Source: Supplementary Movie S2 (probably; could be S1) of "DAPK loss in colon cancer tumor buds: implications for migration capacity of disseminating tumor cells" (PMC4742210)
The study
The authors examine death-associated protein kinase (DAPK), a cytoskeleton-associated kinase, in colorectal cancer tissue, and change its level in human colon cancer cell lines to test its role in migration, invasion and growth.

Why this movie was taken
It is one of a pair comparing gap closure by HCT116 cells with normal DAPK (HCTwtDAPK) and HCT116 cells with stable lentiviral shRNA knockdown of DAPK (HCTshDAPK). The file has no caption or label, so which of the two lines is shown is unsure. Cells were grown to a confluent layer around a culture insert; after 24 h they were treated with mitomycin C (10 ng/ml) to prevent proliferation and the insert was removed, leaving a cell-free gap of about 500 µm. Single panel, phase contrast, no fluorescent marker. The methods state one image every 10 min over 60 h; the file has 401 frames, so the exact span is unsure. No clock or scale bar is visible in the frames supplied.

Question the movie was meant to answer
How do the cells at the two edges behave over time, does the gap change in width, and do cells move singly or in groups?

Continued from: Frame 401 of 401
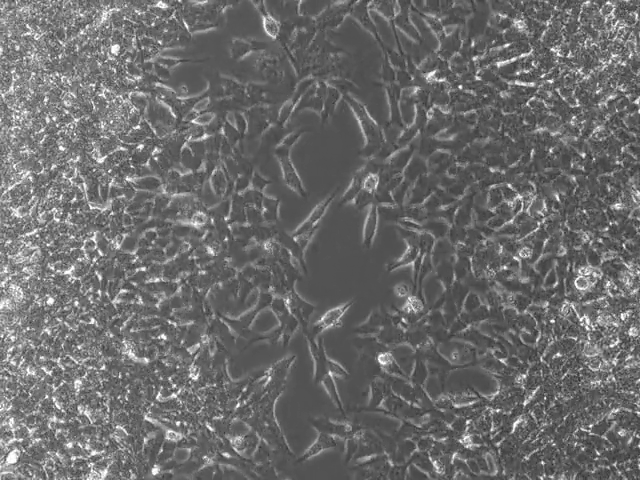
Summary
Two HCT116 sheets move into bare substrate by protruding and gripping at their borders while junctions pull followers along. At the nominal 10 min per frame (exact interval unsure), they first lag, with only about 3% of the gap gained by frame 20 (3 h) and 15% by frame 52 (about 8 h). By frame 98 (16 h) about 60% of the open area remains, and by frame 195 (32 h) about one-third. Early fronts are continuous, with arcs between pointed corners suggesting actomyosin tension. Widespread rounding around frames 92–116 (15–19 h), followed by respreading, probably reflects division. Closing falls from about 14 to 7 µm/h, and the right front nearly stalls, between frames 98 and 107.

Later, pull seems to exceed cohesion: cells lengthen, holes open behind the borders, and a small group breaks away by frame 166 (27 h). From frame 225 (37 h), cells reach across from both sides, but several links thin or break, two of them in the same frame (319). Open area reaches its minimum near frame 381, about 12% of the start, then rises slightly. At frame 401 (67 h) the gap is irregular, partly connected pockets crossed by spindle-shaped cells.

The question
The movie partly answers the question. Gap narrowing is clear, at up to about 16 µm/h before frame 98 and about 5 µm/h after frame 166, with pockets forming and reopening from frame 299 on. Movement is mainly collective, because most border cells stay joined to followers. Exceptions are the breakaway group (frames 138–250), apparently one crawling cell carrying rounded and granular passengers, which later rejoins; a single-cell escape (frames 234–270); and a lone spindle late (from frame 386). The companion movie of the pair closes less: about 46% of its area remains at frame 166 and 25% at the end, against about 37% and 13% here. It shows similar rounding near frame 98 and late holes and spindles, so these features are not peculiar to this line. DAPK's role is still not answered, because neither file names its line and each is a single field. In other work, HCT116 clones lacking DAPK1 had less phosphorylated myosin light chain and migrated more from spheroids (PMC6879526). Residual division also means closure cannot be credited to migration alone.

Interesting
First, holes open behind both fronts, and some reseal (frames 130–299). Follower junctions may fail under traction, though contraction or cell loss could contribute. I am fairly sure of the holes, unsure of the cause. Traction force microscopy with labelled E-cadherin, with and without mild myosin inhibition, would test this.

Second, many cells round, form pairs or multi-lobed clusters, and respread despite mitomycin (frames 92–138). One border cell shows a probable metaphase plate and then two daughters (frames 109–114), so division occurs. Multipolar division is tentative, because at least two clusters arise from neighbouring cells. Histone–GFP with labelled tubulin would settle this, and a mitomycin dose series would show whether the arrest was incomplete.

Third, border cells change from broad, joined shapes to thin spindles (frames 98–401), and many crossings fail. This could mean partial loss of epithelial character or simply stretching in sparse surroundings; I favour stretching, with low confidence. DAPK1-knockout HCT116 clones elsewhere kept E-cadherin and lacked vimentin (PMC6879526), so DAPK loss alone need not cause such a transition. Staining for both, and checking whether shape reverts after local closure, would separate these.

